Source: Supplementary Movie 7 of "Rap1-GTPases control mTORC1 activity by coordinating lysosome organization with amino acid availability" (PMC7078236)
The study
The authors work on cultured human cells and ask how the small GTPases Rap1A and Rap1B, amino acid supply and the actin cytoskeleton relate to the position and number of lysosomes and to signalling by the kinase mTORC1.

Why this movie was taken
It is the control half of a pair testing whether F-actin affects lysosome movement. These are U2OS cells (human osteosarcoma line) stably expressing LAMP1-mCherry, which marks lysosomes, shown here in white on black. They had been treated with DMSO (the solvent) for 30 min; the partner movie shows cells given 0.1 µM latrunculin A, which blocks actin polymerisation. No starvation is mentioned for this movie. It is live confocal imaging of a single plane, so vesicles can leave or enter focus. One panel, one channel; actin, nucleus and cell outline are not labelled. The printed clock runs from 0 to 120 s over 121 frames, about 1 s apart; playback 8 frames per second. Scale bar 10 µm, first frame only. The last frame is black over most of its area, apparently an incomplete scan.

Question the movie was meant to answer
Where are the LAMP1-marked lysosomes in a control cell, and how, if at all, do they move over two minutes?

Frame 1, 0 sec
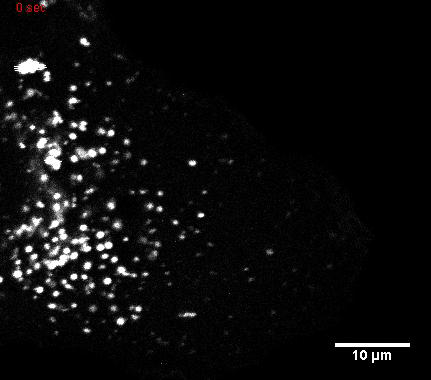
The lysosomes of this U2OS cell are the acidic, degradative end-stations of endocytosis and autophagy, and LAMP1-mCherry sits in their limiting membrane (and also on late endosomes). In other work, kinesins recruited through BORC and Arl8 carry them outward along microtubules, dynein returns them toward the centrosome, and contacts with ER and actin tether or slow them. Their position matters because amino acids activate mTORC1 on the lysosomal surface, and peripheral lysosomes are often associated with stronger signalling. The experiment asks whether F-actin restrains or supports this traffic; this DMSO cell, with its actin filaments left intact, gives the baseline.

At the start, most lysosomes occupy the cell's interior, probably around the nucleus and centrosome, though neither is labelled. Many are separate round vesicles, while others touch or form tight clusters that the microscope cannot resolve individually. The faint haze among them may be LAMP1 in Golgi or endosomal membranes, or lysosomes out of focus. The broad, thin lamella, outlined by weak background, holds only scattered, mostly dimmer vesicles, thinning out toward its edge. One elongated peripheral structure could be a tubule, neighbouring vesicles in a row, or a lysosome moving during the scan. A single frame shows distribution, not yet motility.

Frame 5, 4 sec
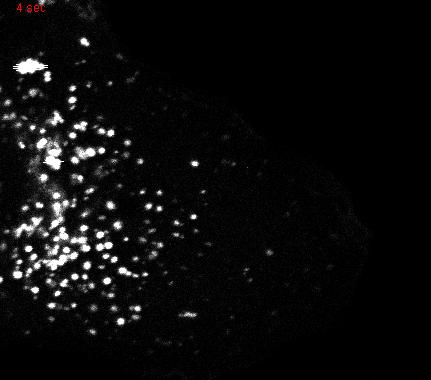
Most lysosomes are holding position over these four seconds, shifting by less than their own diameter, while a few make short runs. That is consistent with organelles that spend most of their time tethered, crowded or only weakly engaged by motors. The clearest mover, a bright vesicle at the inner edge of the lamella, stays still for about two seconds and then travels roughly 1 µm toward the cell interior, near 0.5 µm/s. This pause-then-run pattern suits dynein on a microtubule, though neither is labelled. A second vesicle near the lower border of the main population moves nearly 1 µm outward, mostly in one step, and a bright lamellar vesicle creeps outward about 0.3 µm, so traffic goes both ways and the overall distribution is unchanged.

The elongated peripheral structure keeps its shape and place, which argues against my earlier option of a lysosome moving during the scan; a tubule or a row of vesicles remains possible.

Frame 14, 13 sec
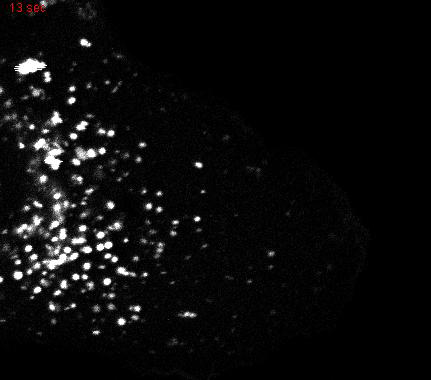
Lysosomes continue to move individually while the population stays in place: the central clusters, the chain of touching vesicles and the elongated peripheral structure barely shift, which also rules out drift of the whole cell.

The clearest run starts at the outer border of the main population. One vesicle creeps for about four seconds, then speeds up severalfold and ends roughly two of its own diameters further out, passing a neighbour that hardly moves. This suggests that release from a tether or better engagement of an outward motor, probably a kinesin, is decided vesicle by vesicle. A faint, elongated pair in the lamella does the reverse, travelling outward quickly until about 8 s and then slowing, as if its motors disengaged or it met an obstacle. Two bright lamellar vesicles also edge outward, by about half a diameter.

The easiest tracks to follow this time are outward, but a handful of vesicles is too few to show net dispersal. Without the latrunculin cell, actin's contribution to the pauses remains open.

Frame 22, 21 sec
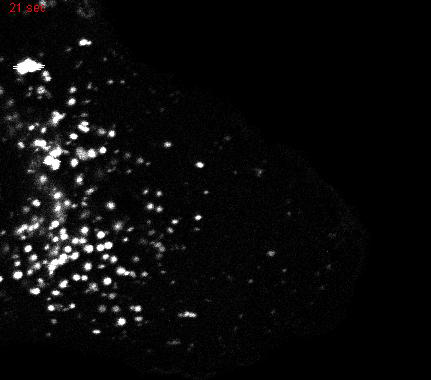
One lysosome makes a long excursion while most of its neighbours stay put, so motility in this control cell remains a matter of individual switching. At the outer border of the main population, a vesicle, probably the one that began running earlier, moves about three of its own diameters further out along a nearly straight path. It covers most of that distance by about 17 s, then slows and almost stops by 20 s, while the vesicle beside it barely moves. A run that straight fits kinesin on a microtubule. The stop could be motor detachment, a tug from dynein, or a contact with actin or ER.

The bright lamellar vesicles, which had been edging outward, now almost hold still, so their creep was not steady dispersal. Deeper in the cell, one elongated spot resolves into two, consistent with adjoining lysosomes shifting apart; fission is not established. The overall distribution remains unchanged.

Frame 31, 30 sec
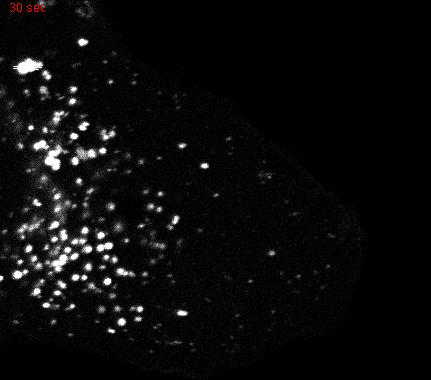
Lysosomes now run both inward and outward through the same region, so individual transport goes on without redistributing the population. A bright vesicle at the inner edge of the lamella, the one that ran inward in the first four seconds, holds until about 24 s. It then travels inward again for roughly three diameters and ends against a vesicle that has hardly moved. Dynein probably pulls it. Its arrival could allow tethering or content exchange, but contact in one plane does not show fusion.

Meanwhile the long-distance runner from the outer border, now in the lamella, leaves its pause and moves outward by another two diameters, so one lysosome can resume the same direction after stopping. Its brighter neighbour creeps less than one, and a third, farther out, stays put. A smaller, dimmer vesicle moves outward only until about 24 s, then stops. These differing timings argue against a shared flow carrying them.

The elongated peripheral structure shortens into a compact body and slides nearly 1 µm inward, while from 28 s a faint straight thread reaches some 3 µm further inward from it. A thin LAMP1 tubule pulled along a microtubule, or small vesicles in line, would fit.

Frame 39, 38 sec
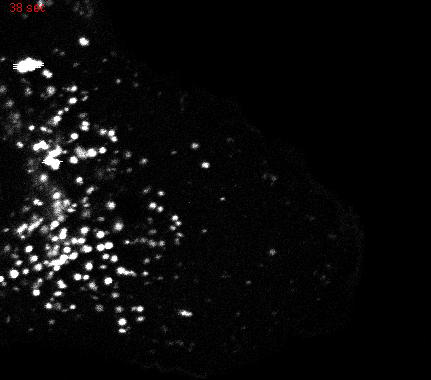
Lysosomes make several staggered outward runs into the lamella while the central population holds, fitting vesicle-by-vesicle motor engagement, probably kinesin on microtubules. The bright lamellar vesicle that had begun moving outward continues for more than one diameter, creeping until about 34 s and then speeding up, although its bright neighbour barely moves. A dimmer vesicle farther out waits until about 34 s and then steps outward. At the lower border, another makes most of its displacement after 35 s and stops beside a larger vesicle.

At the outer border of the main population, an elongated body, probably the pair that met by 30 s, separates into two spots. This favours transient contact over complete fusion, but kiss-and-run exchange remains possible.

Nearby, faint beads appear between a vesicle and a short row from about 37 s, forming a nearly straight string. They may be small vesicles sharing a microtubule or a thin LAMP1 tubule; one focal plane cannot distinguish them.

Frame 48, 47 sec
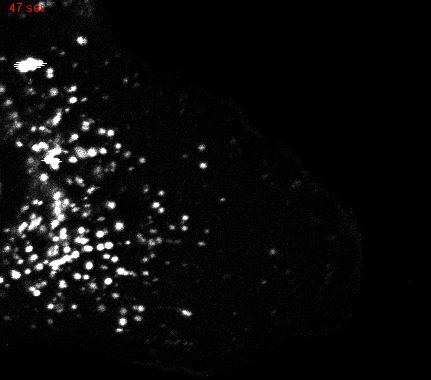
Lysosomes at the outer border of the main population now loosen from a tight group: two edge outward, one stays put and a dimmer one runs three to four diameters into the lamella, fastest around 40–42 s and then slowing. Vesicles this close together share the same cytoplasm, so the difference again points to each one's own motors and tethers, probably kinesin on the runner. The bright lamellar vesicle that sped up earlier falls back to a slow creep.

Deeper inside, one bright lysosome shows a second spot from about 44 s, which then moves away. This could be fission or two overlapping lysosomes parting; the resolution cannot decide.

The string of faint beads breaks up by 40 s, favouring passing vesicles or a short-lived tubule over a stable connection. Near the lower border, the bright elongated lysosome regains its faint inward thread: absent at 38 s, it is there at 39 s and persists to 47 s, reaching up to about 3 µm toward a small vesicle that stays put. Its return along much the same line suggests a LAMP1 tubule drawn repeatedly along one microtubule, though small vesicles in line remain possible. The central population holds its place.

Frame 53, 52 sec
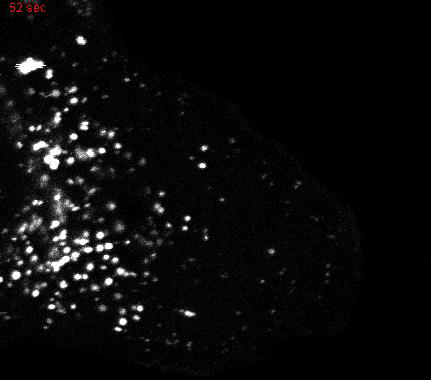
Lysosomes make only short, opposing shifts over these five seconds, so the population stays in place and no long run stands out. In the lamella, one of the two bright neighbours edges outward while the other slips slightly inward, and a dimmer vesicle nearby moves outward by about one diameter. Farther down, a dim vesicle draws up beside another, again by about a diameter. Such small, mixed steps suit tethered organelles or brief, competing pulls from kinesin and dynein.

The bright elongated lysosome near the lower border creeps outward, and its long inward tail shrinks to a stub. A retracting LAMP1 tubule or dispersing small vesicles could explain this, as could part of the tail leaving focus.

Several interior lysosomes blur and dim in place while faint lamellar puncta sharpen. Because this occurs in separate regions together, a small focal shift is likelier than loss of LAMP1 or the arrival of new peripheral lysosomes.

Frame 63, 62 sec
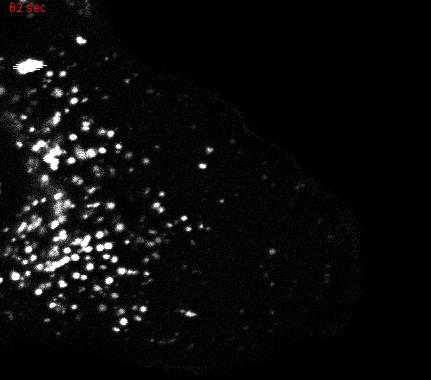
Individual lysosomes keep switching between pausing and moving, now deeper inside the cell as well. Within the main population, an elongated LAMP1 body leaves a hazy patch and moves outward by about two vesicle diameters, most of it by 57 s, then slows. Its stretched shape could be a tubule or two vesicles travelling together, probably drawn by kinesin. Beside the large bright cluster, one elongated body becomes two spots: the inner stays while the outer moves off by about two diameters, largely by 59 s, then pauses. Parting neighbours and fission both fit.

Of the two bright lamellar neighbours, one creeps outward by about a diameter while the other holds. The elongated lysosome near the lower border also barely moves and keeps a short inward tail, so its outward creep has paused.

Several interior lysosomes sharpen while peripheral puncta fade, the reverse of the previous change. This supports a focal shift rather than lysosomes redistributing inward.

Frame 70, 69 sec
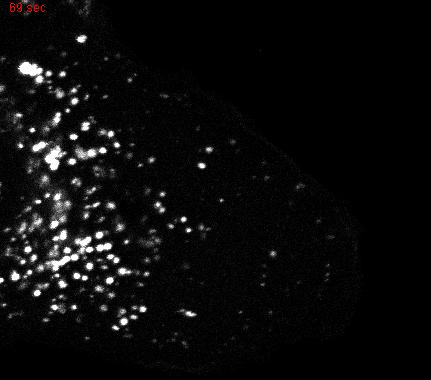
Lysosomes in the very bright body at the upper edge of the main population rearrange, suggesting it is a packed group rather than one giant organelle. At 62–63 s it is a smooth oval. A bulge shows on its outer side at 64 s, another appears lower on that side by 66 s, and from 67 s a distinct round vesicle protrudes there, still touching the group at 69 s. A lysosome pulled by its own motors while held by neighbours would fit. A bud forming before fission is also possible, and saturation hides the boundaries between members.

Farther out, two vesicles at the border of the population move outward: the larger creeps about one diameter over several seconds, while the smaller waits until about 66 s and then covers a bit more. This again fits individual engagement of outward motors, probably kinesins.

The two bright lamellar neighbours and the tailed lysosome near the lower border hold position, so overall distribution is unchanged.

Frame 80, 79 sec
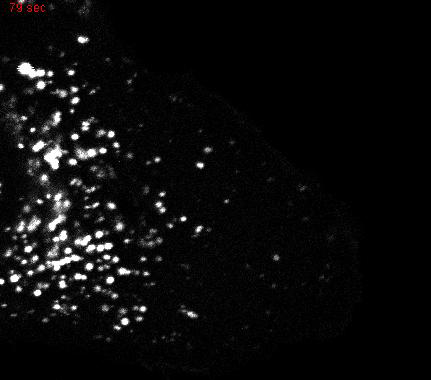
The lysosomes keep switching individually between transport and contact, and the packed group at the upper edge now starts to open. Its protruding round vesicle is still attached at about 74 s, then pulls away by nearly its own diameter and lies free by 79 s. That fits a neighbour escaping its tethers, but completed fission would look the same. A nearby vesicle also moves outward by just over a diameter.

In the inner lamella, one lysosome hardly moves until about 72 s, then travels outward by more than a diameter and slows as it reaches a dimmer pair. It was probably carried by kinesin and then held by contact or crowding. Deeper inside, a fainter vesicle and a bright one come together as one elongated body by 79 s, which could be docking without fusion.

The larger and smaller border vesicles continue outward, each by about a diameter. The two bright lamellar neighbours slip only slightly inward, and the overall distribution holds.

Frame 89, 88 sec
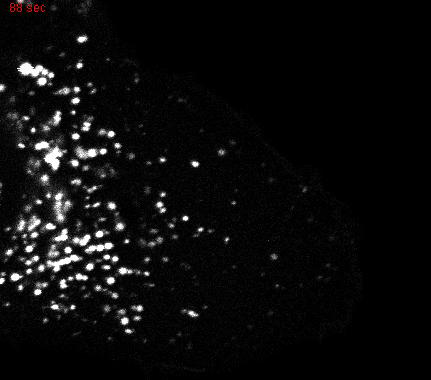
The two bright lamellar neighbours finally part, one travelling outward by about two diameters between 80 and 86 s and then stopping, the other holding until about 86 s and then stepping inward. Opposite moves so close together suggest a different motor balance on each lysosome, probably kinesin on one and dynein on the other, rather than a local flow.

Farther down in the lamella, the elongated body formed when a lysosome reached the dimmer pair comes apart within about a second. By 83 s one vesicle has left it, at more than 1 µm/s, overtakes a faint neighbour and runs about four diameters away, bending sideways as it slows after 86 s. The other stays put. Because two vesicles had just met there, release of a docked lysosome is likelier than fission.

The packed group at the upper edge opens into several touching spots, supporting a cluster rather than one giant organelle, though the vesicle that had pulled free drifts back toward it. Nearby, another lysosome waits until about 84 s before moving outward. Deeper inside, an elongated body, probably the pair that met by 79 s, separates by 82 s, favouring brief contact over complete fusion. The overall distribution still holds.

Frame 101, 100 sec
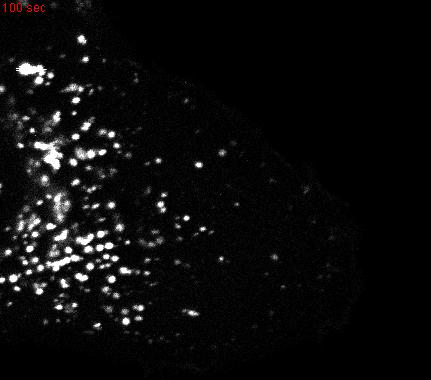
Lysosome transport is not simply radial: a small lamellar vesicle, probably the one that just ran outward, now travels mostly sideways by about three of its diameters. It moves quickly until 90 s, then unevenly, and stops by about 98 s. It probably follows a crossing or curved microtubule, though a bending microtubule carrying it sideways would also fit.

The fastest run comes near the lower border. A vesicle that had been still until 93 s covers about 4.5 µm inward in three seconds, near 1.5 µm/s and at constant brightness, then stops. Its abrupt start, straight path and speed suit dynein on a microtubule released from a tether.

In the packed group at the upper edge, the inner members draw back into a bright bar by about 94 s, but two vesicles stay distinct beside it, so its opening is only partly reversed. Loose tethering or opposing motor pulls could explain this; saturation prevents fusion from being judged. A vesicle just outside it steps outward by 90 s, then holds, while a dimmer lamellar one advances nearly two diameters over several seconds. The inward-stepping member of the two bright lamellar neighbours drifts part of the way back, while the central population stays put.

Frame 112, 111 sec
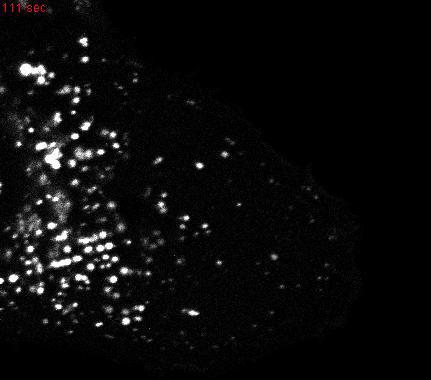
Docking and loosening now dominate over long runs, so lysosomes change partners while the population stays put. In the inner lamella, a faint small vesicle behind a brighter one joins it by about 102 s, and the two remain a single elongated body to 111 s. Contact lasting some nine seconds suggests tethering, though fusion cannot be excluded.

Within the main population, an irregular group draws into a straighter row by about 106 s, perhaps along one microtubule. The chain of touching vesicles beside it also straightens. Toward the lamella, a dim arc breaks into separate faint spots, which suggests a vesicle cluster rather than one tubule. The packed group at the upper edge keeps its bar, with one round end and two vesicles beside it, and looks a little more lobed by 111 s. Interior lysosomes dim slightly by then while the lamella brightens, so a focal shift may account for that and for some of the fading arc.

Farther out, one small vesicle edges outward by about a diameter while another slips inward nearby. The two bright lamellar neighbours and the tailed lysosome barely move, so pausing remains their commonest state.

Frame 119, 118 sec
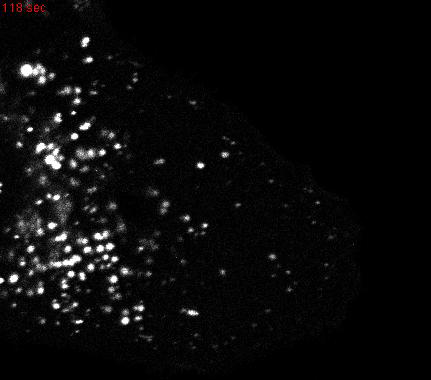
The straight row within the main population comes apart: its members space out by 114 s, and by 116 s a gap divides an inner pair from a brighter outer pair. The alignment was therefore temporary, consistent with lysosomes sharing a microtubule while keeping their own motors. Just below, an elongated body also resolves into two vesicles, whereas the neighbouring chain slides outward and touches the next lysosome by 118 s. Many interior lysosomes dim and blur together while the lamella stays bright, which fits a continuing focal shift rather than loss of lysosomes.

Individual runs continue in several directions. The bright vesicle near the lower border, probably the one that made the fastest inward run, waits until about 114 s, then covers some three diameters further inward by 116 s and stops, probably pulled by dynein. Another, outside the row, moves outward by about two diameters and slows. In the inner lamella, a small vesicle leaves a stationary pair inward, while farther out another steps sideways after 114 s.

The bright lamellar neighbours and tailed lysosome hold. Over nearly two minutes, this control cell combines long pauses with brief bidirectional transport, without obvious redistribution of the population as a whole. Actin's role still requires the latrunculin comparison.

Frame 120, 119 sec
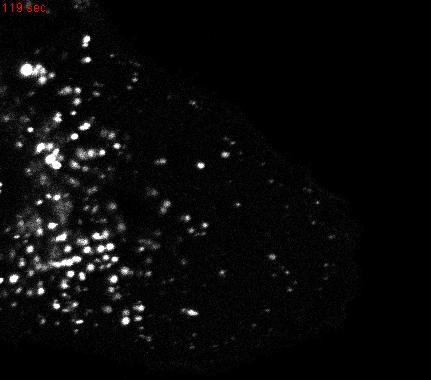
Almost all lysosomes hold position over this last second, so at this instant few are on a processive run. In other work, motor-driven lysosomes often travel around 0.5 µm or more per second, which would show even over so short an interval, so most here are probably tethered, crowded or held between opposing motors.

The chain of touching vesicles in the main population keeps its shape, and the former row beside it stays divided into inner and outer pairs. The packed group at the upper edge, the two bright lamellar neighbours and the tailed lysosome are also unchanged. The clearest shift is in a touching pair above the packed group: its brighter member moves away by less than a diameter while the dimmer one barely follows, which could be the start of separation or a brief stretch against a tether. One second cannot show which, and the lysosome distribution is unchanged.

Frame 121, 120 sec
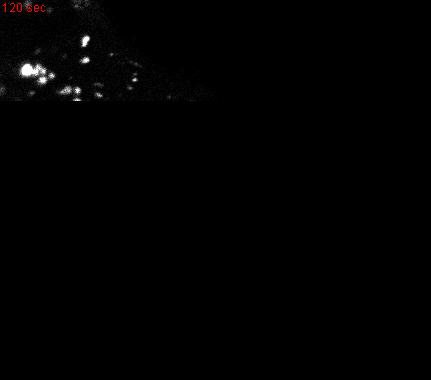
The lysosomes that can still be followed, at the upper edge of the population, stay essentially in place over this last second, fitting the long pauses seen throughout. The packed group there keeps its arrangement of one very bright body with smaller touching members. The scan stopped early, so the blank area below says nothing about lysosome loss, and the row, the chain, the two bright lamellar neighbours and the tailed lysosome cannot be assessed.

The touching pair above the packed group closes again into one elongated body. The shift I noted at 119 s was therefore probably jitter or a brief stretch against a tether, not the start of separation, and one frame of closeness does not show fusion.

Over two minutes, the lysosomes of this control cell mostly pause, with brief individual runs in both directions. Of about 105 bright vesicles that can be followed almost throughout, roughly three quarters end within 1 µm of where they began along the interior-to-lamella axis; about 20 end farther out and about six farther in. That is a modest outward bias, too small to change the overall pattern. Whether F-actin helps hold them requires the latrunculin A comparison.

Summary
Lysosomes receive endocytic and autophagic cargo. In other work, kinesins and dynein move them along microtubules, while contacts with ER, actin or each other hold them. In this DMSO-treated cell, most LAMP1-marked vesicles stayed packed in the interior and fewer, mostly dimmer ones were scattered through the lamella, a pattern kept from 0 to at least 119 s. Individual vesicles paused, then ran: outward near 13–20 s and 40–42 s, inward at 24–30 s and, fastest of all, at about 1.5 µm/s at 93–96 s, and sideways at 88–98 s. One lysosome left the border of the main population and advanced about 13 µm into the lamella in bouts, reaching about 0.6 µm/s at 12–18 s and nearly stopping between bouts, while the bright lamellar lysosome it drew level with shifted by little more than 1 µm. This suggests that each organelle has its own balance of motors, probably kinesin and dynein, and tethers. Vesicles also met and parted. A packed group at the upper edge loosened from 64 s, opened by 88 s and partly closed into a bar by 94 s, with two members still distinct beside it.

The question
For this control cell the movie answers clearly where lysosomes are: mainly interior, with a sparse lamellar population (0, 30, 62 and 100 s). It answers how they move only partly. Most pause: bright vesicles shifted by less than 0.4 µm in almost nine of ten five-second intervals and by more than 0.8 µm in about 4%. Runs go both ways, but of about 105 bright vesicles followed almost throughout, about 20 ended more than 1 µm farther out and about six farther in, a modest outward bias that leaves the overall pattern unchanged. The clearest runs are at 13–30, 38–47, 79–98 and 114–116 s. Single-plane imaging loses vesicles, crowding hides identities, and probable focal shifts at 47–62 s and from about 104 s to the end mimic redistribution. The last frame shows only the upper edge. One cell without an actin label cannot show whether F-actin restrains movement, although in neuronal dendrites actin patches influence lysosome positioning (PMC6669925); that needs quantified tracks from several control and latrunculin cells.

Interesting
First, the elongated lysosome near the lower border shortened and slid inward by 30 s and twice showed a faint thread reaching up to about 3 µm inward along much the same line, at 28–31 and 39–49 s, before keeping only a stub. This could be tubulation during sorting or lysosome reformation, which in starved cells is promoted by WHAMM-assembled actin (PMC6697732), or small vesicles in line. Confidence is moderate that a thread recurred and low that it is a tubule; fast volumetric super-resolution imaging with a luminal dye and labels for microtubules and actin would test it.

Second, the packed group opened and partly reclosed, suggesting loose tethering, perhaps through HOPS or shared ER contacts. Elsewhere, lysosomes that tether rarely fuse and later untether, driven by mitochondrial Mid51/Fis1 and Rab7 GTP hydrolysis (PMC9437119). I am fairly confident it is a cluster, but not of the mechanism. Unsaturated imaging, luminal-dye exchange between members and tether depletion would help.

Third, bright lamellar lysosomes crept slowly between faster runs. Creep could reflect opposing motors, moving microtubules or drag by actin flow; opposite directions in neighbours argue against uniform flow alone. Confidence in the creep is moderate, in its cause low. Tracking alongside labelled actin and microtubules, with acute dynein or kinesin inhibition, would separate these.

